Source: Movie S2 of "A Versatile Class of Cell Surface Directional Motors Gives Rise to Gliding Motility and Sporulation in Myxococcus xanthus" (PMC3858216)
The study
The bacterium M. xanthus turns into round spores wrapped in a polysaccharide coat. The authors ask how the Nfs proteins, which are needed for sporulation and resemble proteins of the gliding motility machinery, contribute to coat assembly, and whether the motility motor Agl has any part in it.

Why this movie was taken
It is a live recording of one cell about 4 h after sporulation was induced with glycerol, apparently in an otherwise wild-type background with no drug (the caption does not say). The cell carries a functional fusion of NfsD to the red fluorescent protein mCherry, so fluorescence reports where NfsD is. Single greyscale panel, 15 frames, 120 by 122 pixels, with no label, clock or scale bar. Playback is accelerated 480 times; the frame interval and focal plane are not given. It is not stated whether a phase-contrast image is combined with the fluorescence; the dark round body in the last frame suggests it may be.

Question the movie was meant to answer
Where is NfsD-mCherry in a sporulating cell, and does its position change over time?

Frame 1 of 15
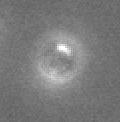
This cell has largely completed its change from rod to sphere, consistent with about 4 h of glycerol induction: its outline is nearly round, with no long axis or obvious poles left. In other work, glycerol turns *M. xanthus* rods into spherical spores within 1–3 h, and the spores lose their peptidoglycan, so no detectable sacculus remains [PMC8144978]. The coat must then take over, with the Exo machinery exporting polysaccharide that is built into a tight layer over the outer membrane. The Nfs proteins are needed for that assembly. Their relatives in the Glt gliding complex span the envelope and are driven by Agl, a motor powered by the proton-motive force, so Nfs might likewise be carried around the spore surface by Agl.

NfsD is unevenly distributed now. NfsD-mCherry is concentrated in one short, elongated patch near the cell's edge, while a fainter, broader arc lies along the roughly opposite edge and a weak glow covers the body between them. This suggests a clustered, envelope-associated pool, probably several complexes unresolved at this scale, plus some dispersed NfsD. The faint arc could be a second NfsD pool, out-of-focus signal, or a phase halo if the images were combined.

A single frame cannot show motion. If the patch travels along the periphery in one direction, transport becomes likely; erratic displacement would favour diffusion, and a fixed patch would suggest anchoring.

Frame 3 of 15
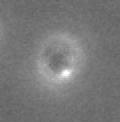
NfsD is not anchored: its main cluster has moved around the spore's periphery, covering about 140°, well over a third of the circumference, clockwise in two frame steps. NfsD-mCherry first stretches into a thinner, dimmer arc along the intervening edge, then reappears as a compact patch beyond it. That intermediate arc favours movement along the envelope over loss of one cluster and assembly of another. The stretching could mean that several complexes travel at different speeds and then bunch again. Blur during the exposure is less likely, because playback accelerated 480 times implies many seconds between frames.

Consistent direction over two steps fits transport, plausibly by Agl, but is too short to exclude diffusion. Rotation of the whole cell could also carry the patch; the cell stays in place, but a near-sphere offers no landmark to test this.

The faint arc opposite the original patch did not travel with it. It has dimmed, as has the glow over the cell body, and now looks like part of a diffuse ring. It is therefore probably dispersed or out-of-focus NfsD over a halo, rather than a second cluster.

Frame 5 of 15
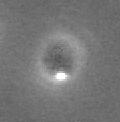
NfsD has nearly stopped travelling and is now gathered into one tight cluster. NfsD-mCherry continues clockwise along the spore's edge, but only by roughly 20° over these two steps, most of it in the first, compared with about 140° before. Meanwhile the dim tail that lay ahead of the patch disappears and the patch becomes a tight, very bright spot. Probably the leading complexes paused and those behind caught up, so part of the small shift may be regrouping rather than travel.

Variable speed without reversal would suit a motor that runs and stalls, perhaps where Nfs engages the growing coat, though that link is a guess. Diffusion along the envelope is still possible. A cluster moving in depth as it crosses the focal plane could also look slow and brighten, so the brightness does not show that new NfsD was added; its centre is also clipped at full white. If whole-cell rotation carried the patch earlier, it must have slowed too.

Away from the cluster, NfsD-mCherry signal falls: in the second step the cell body turns from slightly brighter to darker than its surroundings. Bleaching of dispersed NfsD over a phase image is the simplest reading, although gathering of dispersed complexes into the cluster could contribute.

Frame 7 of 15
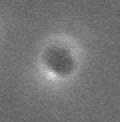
NfsD pauses, then moves on in the same direction. NfsD-mCherry hardly shifts in the first step, staying compact and about as bright. In the second it advances about 30° clockwise along the spore's edge, dims sharply and spreads into a short arc with a faint extension ahead of it. Starting again without reversing fits a motor that runs and stalls better than free diffusion, although a few steps cannot exclude a biased-looking random walk.

The cluster has now been compact while paused and stretched while moving, as it was during the earlier fast run. Probably several complexes bunch when they stall and separate when some start ahead of others, or the cluster leaves focus as it moves off.

The dimming argues against lasting recruitment of NfsD at the pause site. Spreading or movement out of focus could explain it; bleaching alone would not also shift and broaden the patch. Whole-cell rotation remains untested, because the spore surface still offers no independent landmark.

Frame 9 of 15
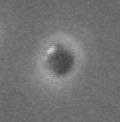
NfsD resumes fast travel around the spore, and in the same direction. The NfsD-mCherry cluster advances clockwise by roughly 70° in the first step and about 40° in the second. Added to the earlier moves, it has covered about 305°, five-sixths of the circumference, without a visible reversal. This persistence favours active transport, plausibly by Agl, over free diffusion, although one cell without a motor mutant or drug cannot identify the motor.

NfsD is dimmer in mid-run, then brighter as it slows, so the link between gathering and slowing recurs. The faint signal left at the old site keeps the earlier patch's striping and is probably compression residue, so it is not good evidence for complexes left behind.

The cluster now sits slightly nearer the cell centre, hinting at a path tilted over the curved surface. The broad rim brightening that lay opposite the cluster before this run has not turned with it. That argues against whole-cell rotation only if the brightening belongs to the cell; a fixed optical halo would tell us nothing. The cell body darkens further, so the dispersed NfsD signal is still fading while the cluster travels.

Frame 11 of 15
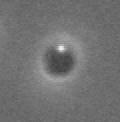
NfsD keeps travelling the same way around the spore, more slowly than in the fast run before. The NfsD-mCherry cluster advances clockwise by a little over 20° in each of the two steps, staying at the edge of the cell body. It has now covered about 350° and is almost back where it began, without a visible reversal. Such persistence around nearly a full circuit is hard to get from free diffusion and fits a directional motor, though it still cannot distinguish Agl from another drive or from whole-cell turning.

NfsD is first dim and drawn out, with a faint tail behind, then becomes compact and very bright although it advances about as far. This weakens my earlier link between bunching and slowing: trailing complexes may have caught up, or the cluster may have come into focus. Recruitment of new NfsD is not needed.

The rim away from the cluster keeps much the same uneven brightness while NfsD moves on. It does not follow the cluster, but it may be an optical halo, so it is not a safe landmark against cell rotation.

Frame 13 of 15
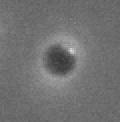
NfsD continues around the spore in the same direction, with no pause or reversal. The NfsD-mCherry cluster advances clockwise by roughly 15° and then nearly 30° along the edge of the cell body, which takes it past its starting position: it has now covered about 390°, more than a full circuit. A motor pulling steadily on envelope-spanning complexes remains the simplest explanation, with Agl the leading candidate, but turning of the whole spore would still look the same.

NfsD stays together as one group: it stretches along its path in the first step, then is compact again but dimmer after a second step about twice as long. So compactness reliably marks neither a stall nor a gain in brightness, which further weakens my bunching idea. Loosely linked complexes or a change in depth could contribute.

NfsD also crosses this side of the spore more slowly than on its first pass, so its speed is not fixed by position on the cell.

The flattened cell edge travels with NfsD, so it is probably glow over the dark body rather than deformation. If Nfs complexes hold coat polysaccharide, such circling could help wrap it around the spore, but the coat is not visible here.

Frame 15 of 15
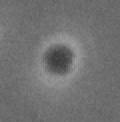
NfsD advances once more in the same direction, then its compact cluster is lost from view. NfsD-mCherry moves about 25° clockwise in the first step, stretched along the spore's edge and brightest at its leading end. That brings its path to about 420°, roughly one and one-sixth circuits, with no visible reversal. In the second step only a weak, broad brightening remains further along and slightly inside the edge. It fits continued clockwise travel but is too faint to track confidently.

The complexes may have moved out of focus on a tilted path or spread over the envelope. NfsD also became dim and drawn out on this side of the spore during its first circuit, then gathered again beyond it. Bleaching probably contributes, since the dispersed signal has faded through the recording, but such an abrupt loss is hard to attribute to gradual bleaching alone. Here the movie ends, so disassembly cannot be excluded. The cell's edge looks round again once the cluster fades, supporting glow rather than local deformation.

Overall, NfsD is mobile at the spore periphery, and its persistent direction favours motor-driven transport. Agl remains a candidate needing a mutant or drug test, and whole-spore rotation is not ruled out.

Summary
About 4 h after glycerol induction, this *M. xanthus* cell is already nearly spherical and carries NfsD mainly in one envelope-associated cluster. The frame interval is not given, so times within the movie can only be frame numbers. NfsD-mCherry travels clockwise quickly (about 140° over frames 1–3), slows and nearly stops (frames 3–6), runs fast again (about 140° over frames 6–9), then moves at roughly 15–30° per frame (9–14). No reversal is visible. The cluster is almost back at its starting position in frame 11 and has covered about 420° by frame 14. In frame 15 it is lost as a distinct cluster. Meanwhile a dimmer glow over the whole body fades until the cell looks dark, probably bleaching of dispersed NfsD over a phase image.

Nfs proteins are needed for coat assembly and resemble Glt gliding proteins, which Agl drives using the proton-motive force. A motor carrying Nfs around the envelope could probably help distribute or wrap coat polysaccharide. Neither the motor nor the coat is visible here, and rotation of the whole spore could also carry the cluster.

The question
NfsD-mCherry lies mostly in a single cluster at the spore periphery, and its position changes. The movie answers both points clearly for this one cell: the cluster is near the opposite edge by frame 5, almost back at its start in frame 11, and continues past it through frame 14. Frame 15 shows no distinct cluster. The cause is only partly addressed. Persistent direction favours active transport over free diffusion, but one cell without a motor mutant, a drug or a surface landmark cannot identify Agl or exclude whole-spore turning. In the companion recording with CCCP, which collapses the proton-motive force, the main cluster stays within about 10° over frames 4–11 while this one circles. That supports an energy requirement, without naming the motor. In the companion recording with a surface lectin, NfsD moves far around a slightly oval cell whose long axis stays fixed, which argues against in-plane spinning there if the oval shape is real. Dispersed or out-of-focus NfsD may also be missed.

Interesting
1. NfsD keeps one direction for more than a circuit, although the rounded cell has no obvious poles. The spore may retain polarity or a track, as gliding motors follow helical paths in rod cells [PMC9120999], or a motor may simply rarely reverse. I am confident of the direction in this cell, not of its cause. Track many cells in 3D with a fixed surface label, with and without *agl* mutation, and co-image polarity proteins.

2. NfsD changes speed, with a near stop around frames 4–6. Motor stalling or resistance from the coat is possible. A tilted path could mimic slowing, but NfsD leaves its starting side at about 70° per frame on the first pass and only about 20–25° on the second, so a fixed path geometry alone cannot explain it. Moderate confidence in the slowing, low in the cause. Compare 3D speeds in cells lacking Exo-dependent polysaccharide.

3. The cluster alternates between compact and stretched, then vanishes in frame 15, on the side where it was also dim and drawn out in frame 2. Loosely linked complexes could separate and regroup, or the cluster may leave focus there, with bleaching making the second loss deeper; low confidence. Use z-stacks, gentle illumination and single-molecule tracking, with longer recording to test whether it returns.

